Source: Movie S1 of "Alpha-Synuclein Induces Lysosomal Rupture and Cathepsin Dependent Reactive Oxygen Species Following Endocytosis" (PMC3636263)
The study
The authors add aggregates of recombinant human alpha-synuclein, a protein linked to Parkinson's disease, to cultured neuronal cell lines and ask what happens to the membranes of intracellular vesicles after the aggregates are taken up.

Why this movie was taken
It is the live-cell companion to images of fixed cells. SH-SY5Y human neuroblastoma cells stably expressing mCherry-galectin-3 (chGal3, red) were exposed for 24 hours to alpha-synuclein aggregates labelled with Dylight 488 (green). Galectin-3 binds sugars normally found only on the outer face of the plasma membrane and the inner face of vesicles; it is diffuse in the cytoplasm of untreated cells and is used as a marker of broken vesicles, where it gathers into spots. Single panel, two colours overlaid, deconvolution fluorescence microscopy at 37 °C. One image every 5 s for 5 min (61 frames); the printed clock runs from 00:00:00 to 00:05:00. Scale bar 3 µm.

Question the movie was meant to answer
Where are the green and red signals relative to each other in living cells, and how do they behave over time?

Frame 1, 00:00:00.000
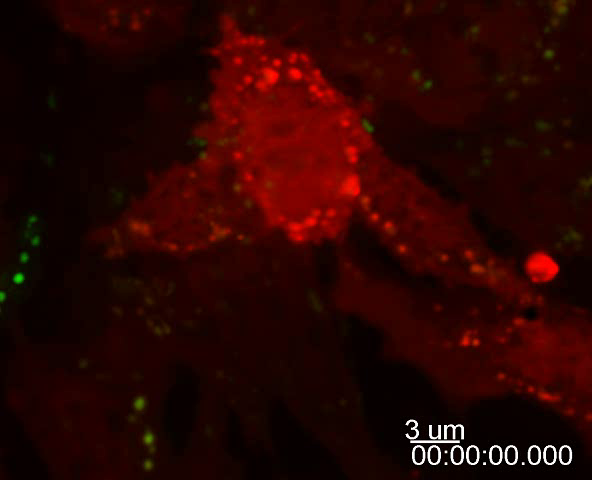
These SH-SY5Y cells have been taking up alpha-synuclein aggregates for a day, and many already carry chGal3 spots, so vesicle damage probably predates the recording. Endocytosed aggregates normally stay behind a membrane and travel through endosomes toward lysosomes, while galectin-3, made in the cytosol, cannot reach the sugars lining the inside of those vesicles. A rupture exposes the sugars, and chGal3 condenses from its diffuse pool onto the broken vesicle. The movie asks whether aggregate and chGal3 share a vesicle and stay together as it moves.

The brightest cell keeps a diffuse chGal3 pool and has many spots packed around its central, probably nuclear, region. Most of these show little synuclein, perhaps because the cargo has dispersed, or because high expression makes chGal3 cluster without rupture. Along its tapering extensions several spots carry both signals, as expected if the aggregates sit in ruptured vesicles.

The dimmer cells express the reporter weakly, yet their brightest synuclein spots near the lower edge also stand out in chGal3, more than doubling the signal there, so they too may be ruptured; lysosomal autofluorescence is not excluded. Other synuclein spots show no chGal3 enrichment, consistent with intact vesicles or aggregate still outside cells. The still brighter synuclein group in the far-side cell has almost none, but that cell makes hardly any reporter and cannot report rupture. The large chGal3-filled sphere beside one extension is possibly a bleb or debris. One still cannot separate shared vesicles from chance overlap; joint movement would.

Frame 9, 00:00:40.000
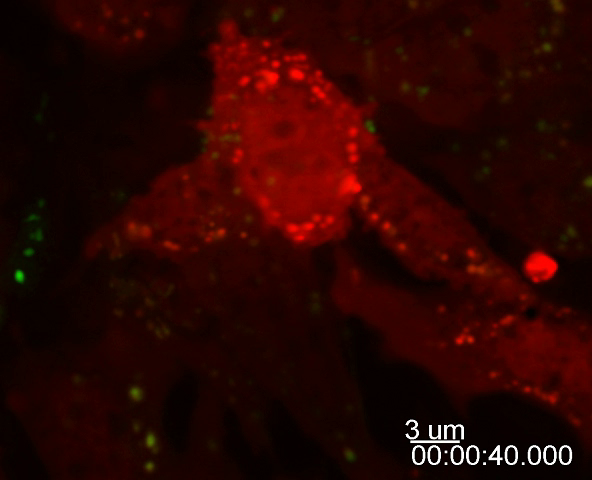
An aggregate and its chGal3 coat travel together in the thin process of a dim cell at the lower edge: a double-labelled spot enters there by about 0:20 and advances about 1.3 µm by 0:40. Its local chGal3 signal is roughly double the surrounding cytoplasm. The two signals keep pace, with a small offset along the path that fits the two channels being captured one after the other. Such a run, while nearby structures hold still, probably reflects microtubule motors pulling one ruptured vesicle, and it is far harder to explain by chance overlap than a stationary pair. Vesicular autofluorescence could mimic chGal3, though.

The ruptured vesicles in the brightest cell mostly hold position, with local jostling. On the tapering extension leading toward the large sphere, several spots keep both synuclein and chGal3 with only small displacements. In the other extension, an elongated double-labelled cluster begins to resolve into two lobes, probably vesicles shifting apart or in depth.

The brightest cell's margin bulges beside a synuclein spot by 15 s, then largely draws back by 40 s, as expected of an actomyosin-driven bleb or ruffle. Diffuse chGal3 fills the bulge. A dark oval, probably a nucleolus, supports the central region being nucleus, which galectin-3 is known to enter. No fresh chGal3 recruitment is clear, so these spots look long-lived.

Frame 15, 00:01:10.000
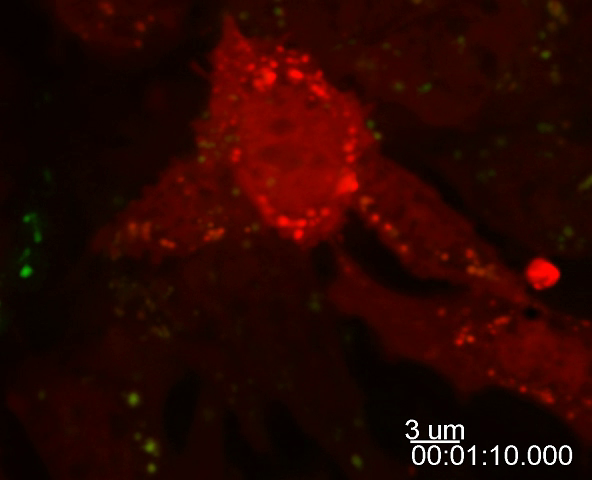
The ruptured vesicles in the brightest cell's extensions remain almost parked while the cell surface around them remodels. In the extension leading toward the sphere, the double-labelled group keeps its arrangement, with synuclein and chGal3 still together after another 30 s. Such vesicles are probably tethered or crowded, or have lost their motors after damage. In the other extension the double-labelled cluster at the tip separates into two spots. The chGal3 spots beneath the nucleus shuffle locally, with no clear new recruitment.

In the dim cell's process at the lower edge, the double-labelled spot reverses, slipping back about half a micron from its farthest point, and chGal3 turns with the synuclein. A change of direction shared by both signals is further evidence for one vesicle, and back-and-forth motion fits opposing motors.

The brightest cell's blunt apex sharpens into a pointed protrusion and a thin spike appears beside it, probably driven by actin. The synuclein spot at the opposite margin resolves into two, either aggregates separating or neighbours shifting in depth.

Synuclein spots in the far-side cell rearrange without chGal3, but that cell has almost no reporter, so its mobility says nothing about rupture. In the dim, reporter-expressing cell beyond the brightest cell's flank, a synuclein spot with no chGal3 enrichment moves about 0.9 µm, a better candidate for an intact vesicle. The large sphere drifts about 0.4 µm relative to the nearby vesicles, favouring a loosely attached bleb or debris.

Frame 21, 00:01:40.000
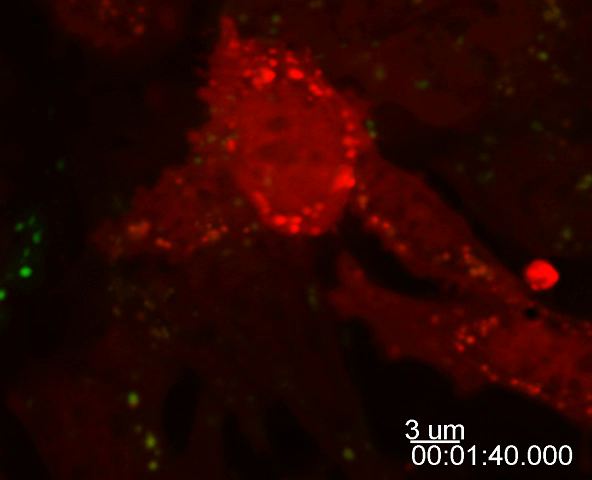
The ruptured vesicles are rearranging locally rather than leaving on long runs. In the brightest cell's extension leading away from the sphere, separate double-labelled spots draw into one compact cluster by about 1:20 and stay there, while the neighbouring group loosens into a string of spots. Synuclein and chGal3 remain together through both changes, modest support for a shared vesicle. The clustering could be tethering, early gathering for autophagic clearance, or simply overlap in depth; without an autophagy marker these cannot be separated.

The double-labelled spot near the lower edge turns forward again and advances about 0.8 µm by 1:30, then nearly stalls. Synuclein and chGal3 make this second advance together. Such stop-and-go movement fits motor-driven transport of one ruptured vesicle. In the dim cell beyond the brightest cell's flank, the synuclein spot without chGal3 enrichment moves about another 0.7 µm, so vesicles with and without the rupture marker are both mobile.

The brightest cell's margins sprout small knobs and scallops, probably from actin ruffling or blebbing. One knob beside the marginal synuclein pair grows by 1:25 and later subsides, while the pair barely moves and gains no obvious chGal3, so surface activity here is not accompanied by visible new rupture.

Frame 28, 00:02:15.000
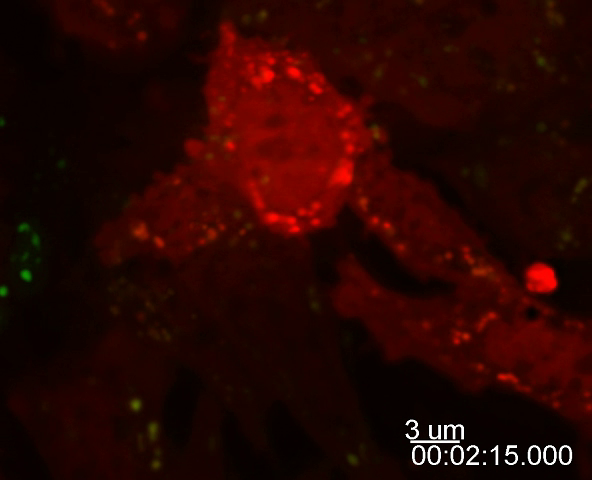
The brightest cell keeps remodelling its cortex while its ruptured vesicles stay nearly parked. Its flank below the pointed protrusion loses its scallops and becomes smooth by about 2:00. A round, chGal3-filled knob then swells where the body meets the extension leading away from the sphere by 2:10–2:15, probably a pressure-driven bleb where membrane has detached from cortical actin. On the opposite margin, new projections surround the synuclein pair. The pair looks more mixed with chGal3, but diffuse reporter in the projections, with synuclein dimming (probably bleaching), explains this without new rupture.

Double-labelled vesicles in both extensions keep their pairing through sub-micron shifts. In the neighbouring chGal3 cell, spots along the lower margin draw into a short bright rod by 2:00 that persists, probably vesicles crowding together; it shows little synuclein.

The mobile lower-edge vesicle hardly advances, jiggling over about 0.4 µm with synuclein and chGal3 together. In the adjoining dim cell, two large double-labelled spots close on each other, one moving about 0.8 µm and the other about 0.4 µm the opposite way, each keeping its chGal3. Opposite movements cannot come from field drift, so these ruptured vesicles, or the cytoplasm carrying them, are moving independently.

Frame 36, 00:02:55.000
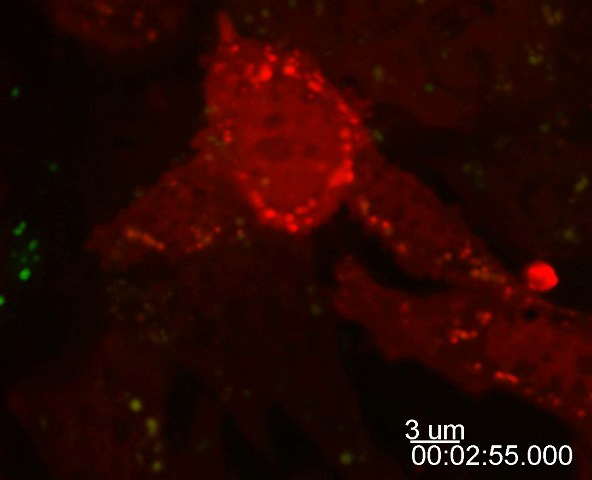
The brightest cell retracts its bleb: the chGal3-filled knob at the base of the extension leading away from the sphere shrinks and divides by about 2:30 and is reduced to a low bump by 2:55. This fits actomyosin rebuilding under detached membrane. The apical protrusion lengthens by roughly half a micron. Projections around the marginal synuclein spots thin, leaving synuclein more distinct there, which supports diffuse reporter, not rupture, as the source of the earlier mixing.

In the same extension, the compact double-labelled cluster draws out into a short line by about 2:35, still carrying synuclein and chGal3. Ruptured vesicles may be spreading along a cytoskeletal track, though membrane stretching is possible. The two signals rearranging together adds support for shared compartments. The lower-edge double-labelled vesicle stays within about half a micron of its place, a pause after its earlier runs.

In the far-side cell, a synuclein spot moves almost 2 µm, mostly after 2:40, while its neighbours shift less or differently. That favours active transport, perhaps of an endosome, over drift. Its lack of chGal3 says nothing about membrane integrity, because this cell's cytoplasm has almost no reporter.

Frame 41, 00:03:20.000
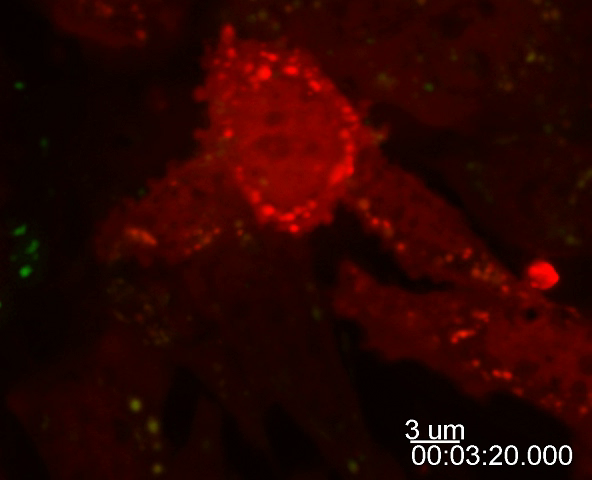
The brightest cell goes on remodelling its surface while most of its ruptured vesicles stay put. The apical protrusion shortens by about 0.8 µm and blunts into a knob, reversing its earlier growth. Small chGal3-filled knobs appear along the adjacent flank by about 3:10, and projections reform beside the marginal synuclein spots. Renewed blebbing or ruffling is likely, as actin support and contractile tension shift locally.

In the extension leading away from the sphere, the tip draws back roughly half a micron and the double-labelled line gathers into a shorter wedge. Synuclein and chGal3 again rearrange together, but the retracting extension could be carrying these vesicles passively. The chGal3 necklace around the nucleus keeps its pattern, with no clear new recruitment.

The lower-edge double-labelled vesicle ends its pause and heads back about 0.6 µm the way it came, chGal3 moving with synuclein, while the large double-labelled spots in the adjoining dim cell hold still, so field drift does not explain it. In the far-side cell, a synuclein spot travels about 1.5 µm, mostly by 3:10, while the bright group nearby barely shifts. This again favours active transport, but that cell has too little reporter to show whether the vesicle is intact.

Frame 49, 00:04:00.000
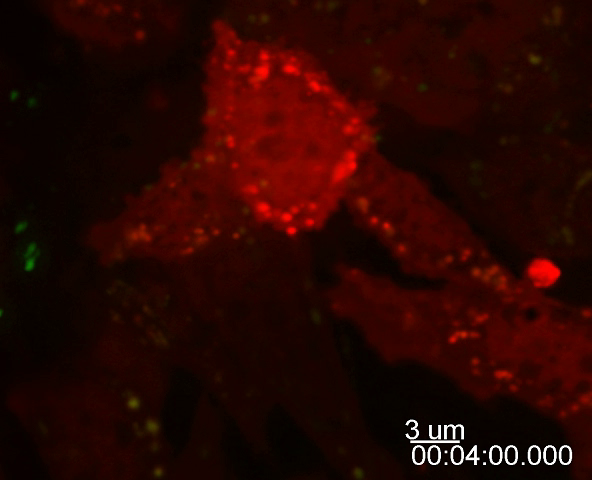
The brightest cell pushes its edges outward again while its ruptured vesicles still only shuffle. The blunt apical knob becomes a broader, pointed protrusion, mainly after 3:45, and the extension leading away from the sphere regains almost half a micron at its tip. The knobs on the flank between them subside, probably as cortical actin reassembles and contracts.

In that extension, the double-labelled wedge loosens into separate spots, with synuclein and chGal3 still associated. This adds a little support for shared vesicles, but the re-extending cytoplasm could be carrying them. The lower-edge double-labelled vesicle continues its return by about half a micron with both signals together. Near the nucleus, the chGal3 necklace opens a small gap beside its largest cluster, probably from vesicles shifting sideways or in depth; no new recruitment is clear.

In the far-side cell, a synuclein spot travels about 2.5 µm, mostly between 3:25 and 3:55, toward another spot that moves less. This contrast again favours active transport, probably in an endosome. The cell makes so little reporter that the membrane could be broken unseen.

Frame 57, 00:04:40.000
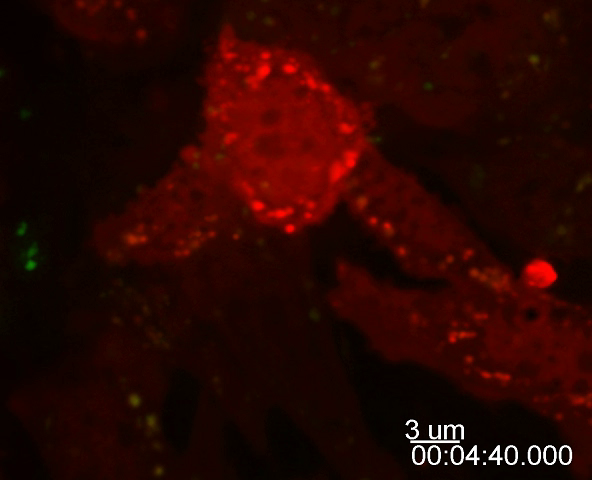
The brightest cell begins another blebbing cycle where its body meets the extension leading away from the sphere, while its ruptured vesicles remain local. A round, chGal3-filled knob about 1 µm across is clear there by 4:35 and persists. Recurrence near the earlier bleb suggests weak cortex-membrane attachment, with contractile pressure pushing cytoplasm outward; its smooth filling looks like diffuse reporter, not a newly broken vesicle. The apical protrusion narrows.

In the neighbouring chGal3 cell, separate spots on the lower margin line up into a short row by about 4:20 and hold it, perhaps along a cytoskeletal track or by crowding. Spots beneath the brightest cell's nucleus also close up. Double-labelled groups in both extensions keep synuclein and chGal3 together through small shifts. The lower-edge double-labelled vesicle completes its return and slips out of view where it came in, its two signals together until it leaves, so this cell can move a vesicle that appears ruptured in both directions.

Two spots in the nearly reporter-free far-side cell part in different directions while the bright group nearby moves little, again arguing against field drift alone.

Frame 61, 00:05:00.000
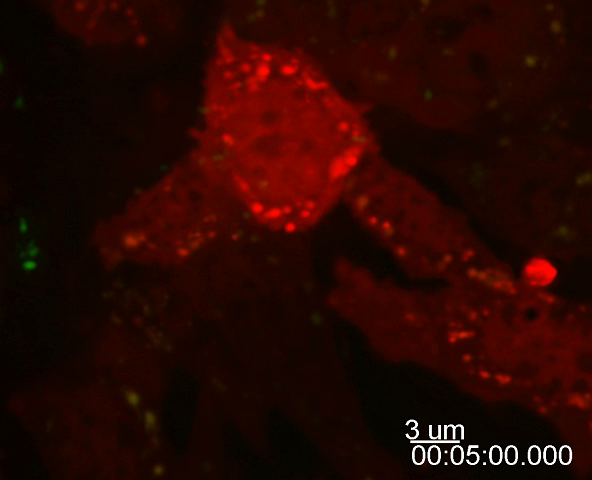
The brightest cell takes back its second bleb: the chGal3-filled knob where the body meets the extension leading away from the sphere shrinks mainly after 4:45, leaving a small spike by 5:00, probably as actomyosin rebuilds beneath the membrane. Fine spikes also emerge near the opposite marginal synuclein spot by 4:50, and the spot comes to lie over the cell edge, perhaps through spreading or surface capture.

Beside the shrinking bleb, two synuclein spots part. One moves about 2 µm along the extension's edge, mostly by 4:55, while its neighbour shifts little. By then it lies just outside the reporter-filled cytoplasm, with no chGal3 above the empty surroundings. It is therefore probably aggregate on the moving cell surface, or in a thin neighbouring process, rather than in an endosome of this cell, so its lack of chGal3 is not evidence of an intact vesicle.

Double-labelled groups in both extensions keep synuclein and chGal3 together, and the neighbouring cell's lower row of spots loosens. Across five minutes, persistent pairing in the brightest cell, and the micron-scale runs and reversals made jointly in the dim lower-edge cell, support aggregates sharing ruptured vesicles that move as units. No rupture event was clear.

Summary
SH-SY5Y cells take up alpha-synuclein aggregates into membrane-bound vesicles. When such a vesicle breaks, cytosolic chGal3 can reach its inner sugars and gathers there. After 24 hours of exposure, chGal3 spots are already present at 00:00, so most damage probably predates the movie. The brightest cell keeps a perinuclear necklace of chGal3 spots, mostly with little visible synuclein, and double-labelled groups in both extensions. Dim cells near the lower edge also hold double-labelled spots.

In the brightest cell these groups mostly shuffle locally. In the extension leading away from the sphere, they compact by about 1:20, draw into a line by 2:35, gather into a wedge by 3:20 and loosen by 4:00, with both signals still associated. In a dim cell's process, one double-labelled spot runs about 1.3 µm between 0:20 and 0:40, reverses, advances again by 1:30, pauses, and returns out of view after about 4:15. Far-side synuclein spots move about 1.5–2.5 µm, probably by active transport, in a cell with almost no reporter. Meanwhile the brightest cell's surface remodels: the apical protrusion lengthens, blunts and re-forms, and chGal3-filled knobs, probably blebs, swell by 2:15 and 4:35 and then shrink. No new rupture was clear.

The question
Largely answered. Synuclein and chGal3 overlap or lie side by side at many spots in the brightest cell's extensions and in dim cells, and the pairing persists from 00:00 to 5:00. The lower-edge spot supplies the stronger test: both signals advance, reverse and return together over up to 1.8 µm. Bleed-through does not explain its chGal3 signal, since brighter far-side aggregates show almost none; lysosomal autofluorescence is not excluded. This supports aggregates residing in ruptured vesicles that move as units. Overlap is incomplete: perinuclear chGal3 spots show little synuclein, and some synuclein spots in reporter-expressing cells show no chGal3 enrichment, as expected of intact vesicles or aggregate outside cells. The movie does not show rupture happening, or that synuclein caused it.

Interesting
1. A double-labelled vesicle makes micron-scale runs in a thin dim-cell process, while those in the brightest cell stay nearly parked. Rupture alone may not stop transport; crowding, chGal3 load or tethering might. In another dim cell, a synuclein spot without chGal3 enrichment moves almost 3 µm by 2:00, so both classes can travel. Confidence is moderate for the motion, low for the cause. Track both classes within single cells expressing similar chGal3, with motor and lysosome markers, nocodazole and an unlabelled-aggregate control.

2. The perinuclear chGal3 spots carry little synuclein, and those beside the nucleus form a longer cluster by 5:00. They could be older ruptured vesicles whose cargo dispersed or was degraded, gathering for clearance, or reporter clustering from overexpression. Confidence is low. Image LC3 and LAMP1 over hours, with an untreated control and a sugar-binding-deficient galectin-3.

3. Probable blebs recur where the body meets one extension. The cortex may be weakly attached there, or the cell stressed. Local recurrence is fairly certain; its cause and any link to synuclein are unknown. Compare untreated cells using membrane and actin reporters, blebbistatin and a viability dye.

